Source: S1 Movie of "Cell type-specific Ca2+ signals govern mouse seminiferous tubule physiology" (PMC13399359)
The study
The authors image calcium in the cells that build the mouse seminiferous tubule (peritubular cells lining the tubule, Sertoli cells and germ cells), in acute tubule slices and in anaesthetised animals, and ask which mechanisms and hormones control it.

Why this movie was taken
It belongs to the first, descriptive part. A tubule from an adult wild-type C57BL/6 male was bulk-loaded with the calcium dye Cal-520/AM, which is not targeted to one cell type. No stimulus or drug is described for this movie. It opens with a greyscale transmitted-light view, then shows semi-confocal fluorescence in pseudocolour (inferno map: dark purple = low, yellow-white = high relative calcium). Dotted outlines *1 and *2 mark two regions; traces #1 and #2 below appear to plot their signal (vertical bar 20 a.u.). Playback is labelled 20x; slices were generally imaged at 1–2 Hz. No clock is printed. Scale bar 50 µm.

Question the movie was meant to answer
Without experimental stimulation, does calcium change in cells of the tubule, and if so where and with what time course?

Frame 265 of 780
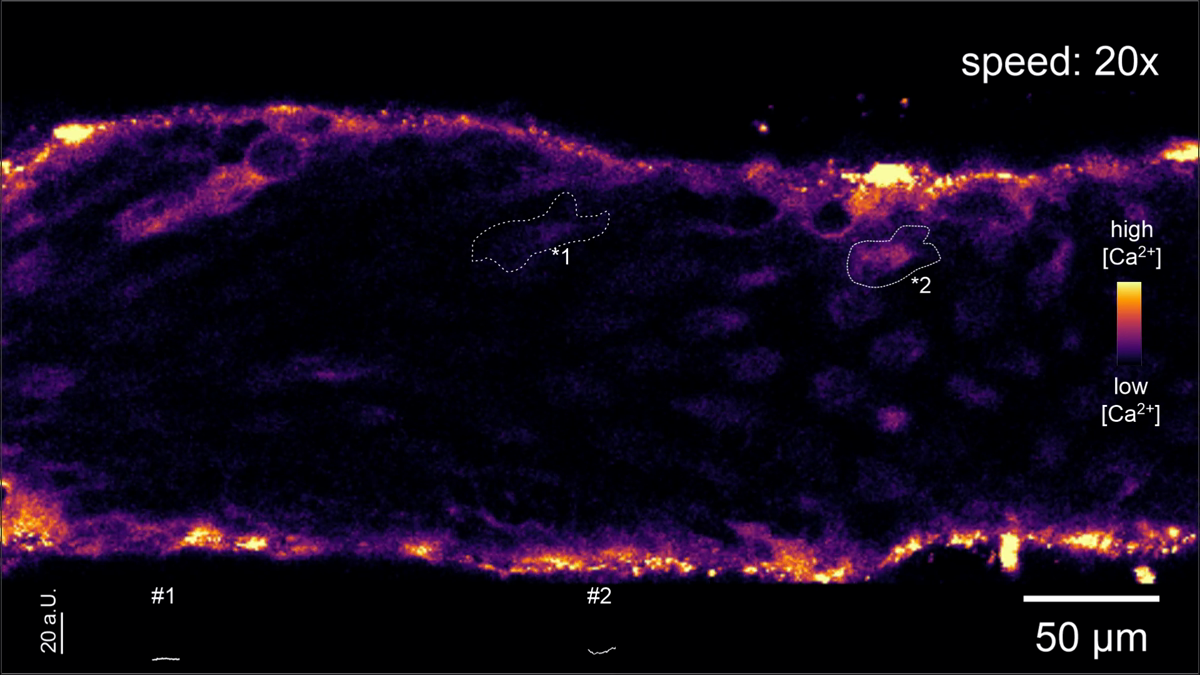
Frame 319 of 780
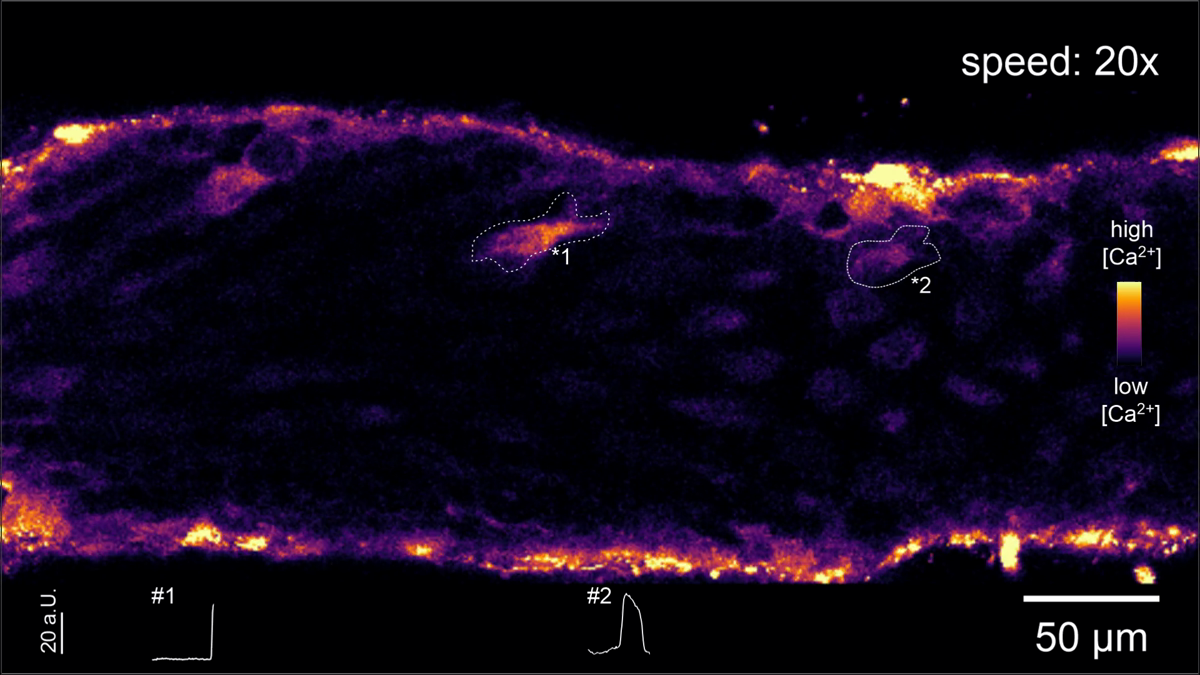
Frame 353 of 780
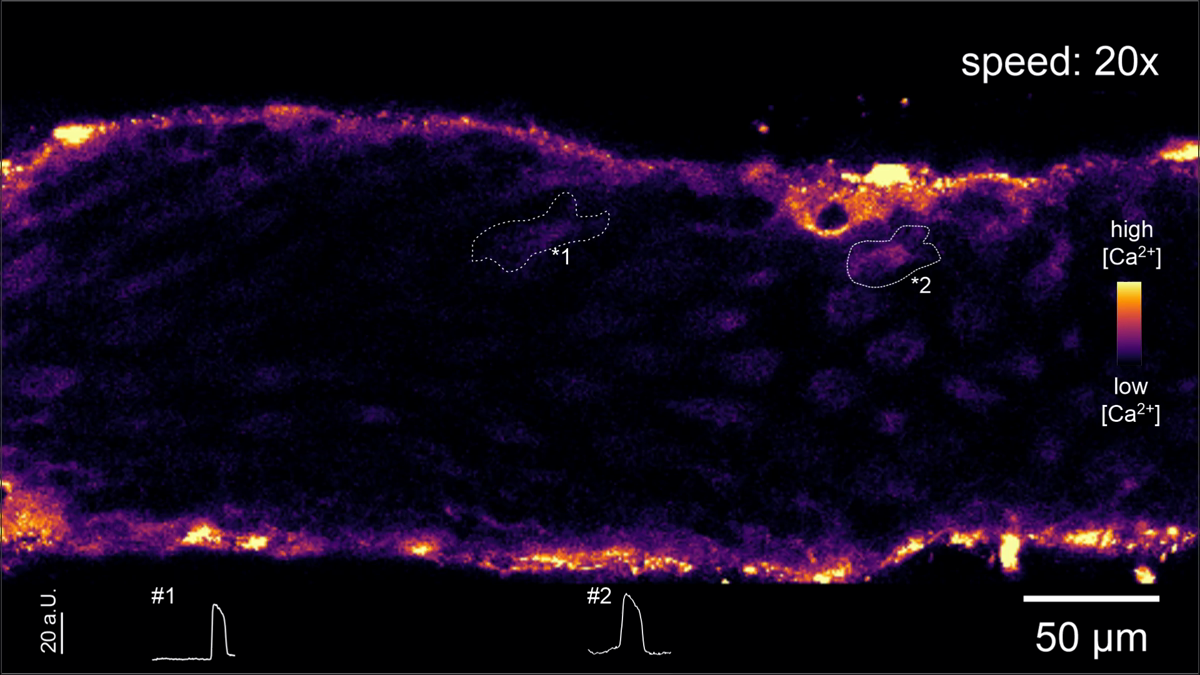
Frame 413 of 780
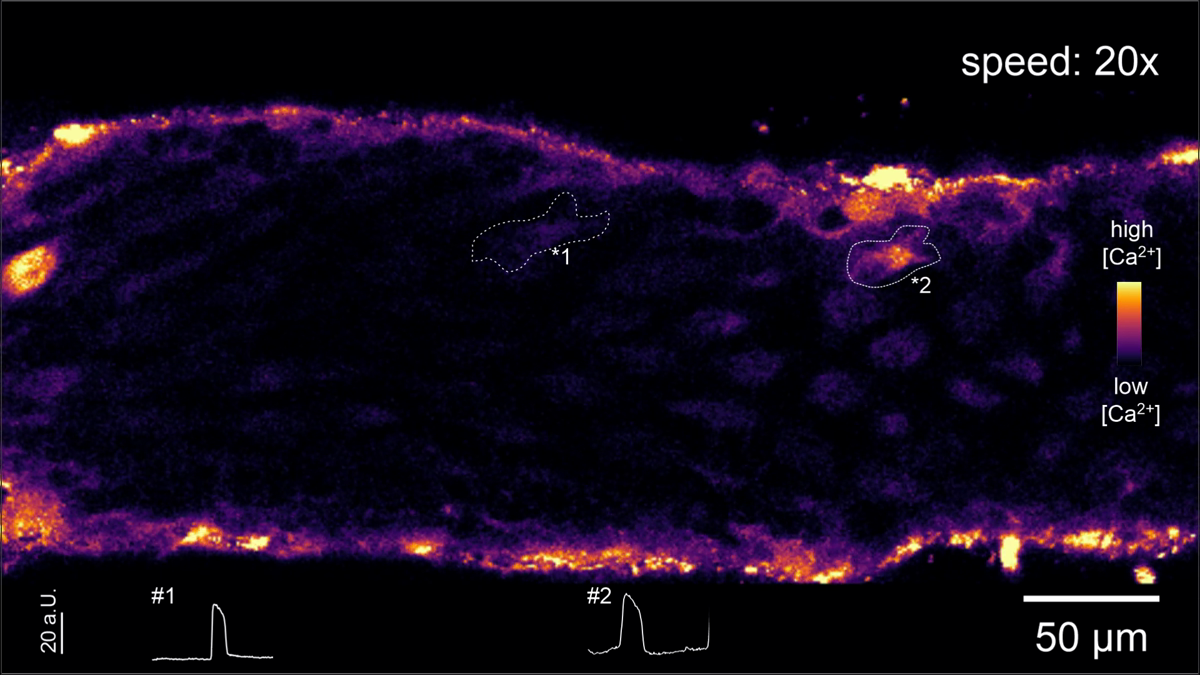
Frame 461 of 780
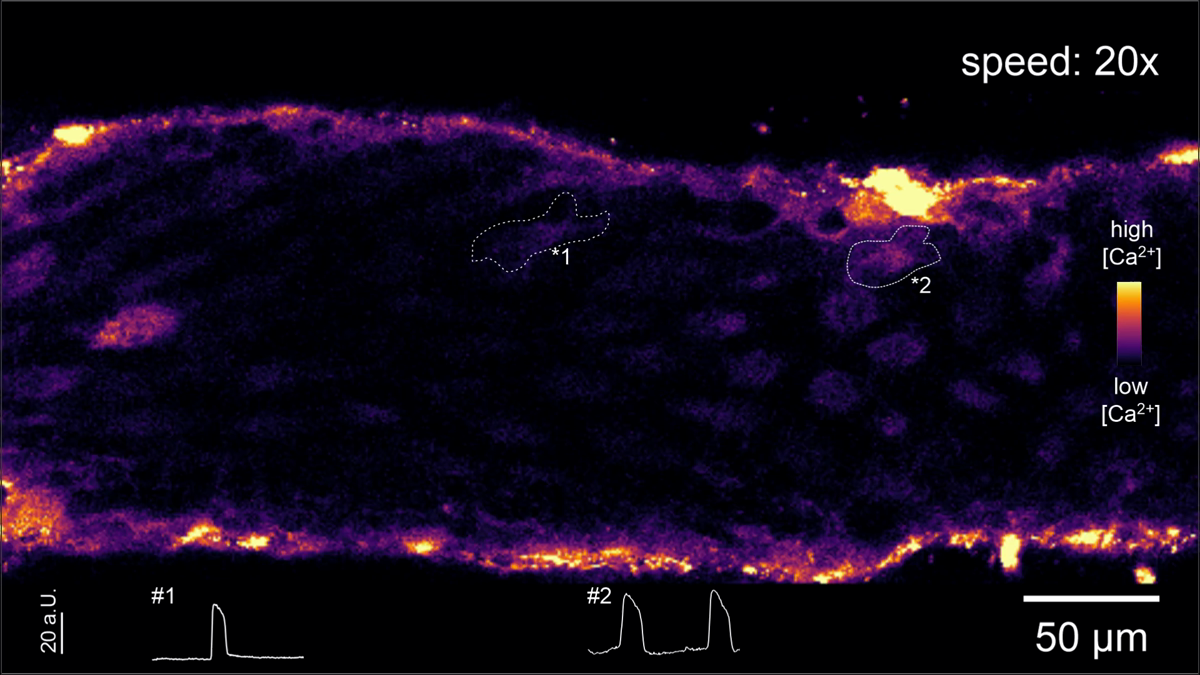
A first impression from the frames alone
A single cell fires evenly spaced pairs of calcium transients, with slightly lengthening intervals. Seen: four pairs, with flares 15-21 s apart within a pair and pair starts about 95-115, 100-120 and 105-125 s apart (assuming 25-30 fps playback). Other cells repeat loosely or rarely. Inference: two nested time scales, a short refractory or refilling step and a slow recovery step, suggest an intrinsic burst oscillator rather than chance triggering. The small, steady lengthening of the gaps could be gradual rundown of stores, dye buffering or light exposure, but it rests on only three gaps with coarse onset estimates. The cell could be a Sertoli base or a wall cell.

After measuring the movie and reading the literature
One testis cell signals in repeated calcium pairs
In one unstimulated mouse sperm-producing tubule, one of 15 active sites examined fired four similar pairs of calcium pulses (a short one, then a longer one) about 95 to 125 seconds apart; whether this is a true inner rhythm was not tested.

What is untested comes first. This cell was neither marked nor treated, and no other movie is long or fine enough to show its rhythm, so cell type, mechanism and self-pacing are inference.

What is seen: a compact cell on the lower wall with a short inward arm fires four pairs of calcium pulses. Each begins with a sharp rise, falls only partly, then climbs into a broader dome of similar height. First pulses start at frames 261, 402, 556 and 711; second pulses follow after 23-26 frames, or 15-20 s at 25-30 fps. The two pulses share one footprint (r 0.89-0.94), without matching movement, brightness steps or saturation. Two alternating cells or an optical artefact are unlikely.

The pairing is this cell's habit, not the tissue's. In a count over 16 hand-placed sites, 15 gave 25 episodes. Two-humped episodes were 4 of 4 here and 3 of 21 elsewhere, once each in three sites, one of them marginal. No other site repeated a pair.

The first reader's steady lengthening fails. Intervals are 141, 153.5 and 155.3 frames; the last two are equal within sampling, and peaks do not decline.

Self-pacing is about even odds. Three intervals with CV 0.05 are unusual by chance (0.002-0.01), but the cell was chosen for regularity; correction gives about 0.03-0.15 for 15 sites. The next most active site, *2, is less even (CV 0.15 from two intervals). Against independence, other sites started within 6 frames of three of the four pairs (5 coincidences, 1.7 expected, p 0.01-0.02); over other windows p reaches 0.31, and the fourth start had no partner. Local triggering therefore stays open, although the paper finds transient Sertoli signals in vivo largely uncorrelated.

Pulses of 12 s or more fit the paper's slow Sertoli signals better than its brief peritubular ones. The paper's drug and knock-down data make IP3-driven store release the likely machinery.

The paper plots isolated pairs (Fig 1C cell 2, Fig 3F SC 1) and roughly even broad episodes (Fig 2B cell 3, Fig 8H), but no repeated pairs that I saw, and says few cells, if any, are highly periodic. What remains new is small: one cell with four measured pairs, and a caution that counting each pulse (CV 0.81) hides the even spacing of episodes (0.05). Mixed narrow and broad spikes are known in HEK293 cells. Grouping pulses in the authors' existing 1,786 traces would decide how common this is.

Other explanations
1. Two adjacent cells in turn. Against: pulse maps coincide, body and arm both follow. A cell stacked in depth is not excluded. 0.04.
2. Motion, focus, lamp or display artefact. Against: small shifts, no control steps, no saturation. 0.02.
3. Spacing regular by chance and by selection. For: three intervals, one cell, corrected p about 0.03-0.34; *2 is less regular. Does not explain the repeated pairing. 0.3.
4. Triggered or paced by neighbours. For: partners within 6 frames at 3 of 4 starts, p = 0.01-0.02 at that window, 0.01-0.31 across windows. Against: no partner at 711, different partner sites each time, and the nearby fragment m730 joined once of four and fired once alone. 0.2.
5. Rundown of stores, dye buffering or light exposure. Against: peaks unchanged, last two intervals equal within sampling. 0.05 as a cause of lengthening.
6. Germ or peritubular cell. Against: paper's peritubular pulses are much shorter and its spermatogonial ones slow-rising and rare; this cell rises in about 2-4 frames. 0.25 together.
Rivals 3 and 4 compete over pacing; 6 is a separate question.

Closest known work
Nearest: PMC13399359 (source, opened). Same: tissue, movie, isolated pairs in two traces, evenly spaced broad episodes in others, IP3/ER/SOCE dependence. New here: four successive, similar pairs from one cell, measured.
PMC12341962 (opened, passages): stimulated HEK293 cells lacking STIM1/2 make narrow and broad calcium spikes in one cell, modelled by slow total-calcium changes and IP3 feedback. Differs: agonist-driven line, no fixed sharp-then-broad pair.
PMC7840184 (opened, passages): spontaneous and ATP-evoked peritubular calcium and contraction. Differs: other cell type; an endogenous oscillator is left as an open question.
PMC3171394 (abstract only): models with complex periodic calcium oscillations.
The source's reference 31 on germ cell oscillations was not found or read. Bursting calcium oscillations in other cells are established (general knowledge).

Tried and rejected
Pair finder: unspecific, not used (29). Steady lengthening and rundown: not supported (39). Two-cell alternation: rejected by maps (6). Motion and flicker: rejected (11). Frame rate from duplicate frames: failed (18). Coincidence with other sites: window-dependent, p 0.01-0.31, kept as evidence against full independence (40, 42). *2 as a second regular cell: only two intervals, CV 0.15 (40). First colour inversion ran out of memory, redone (1, 3). Literature searches without a direct match: 26-28, 34, 35, 38.

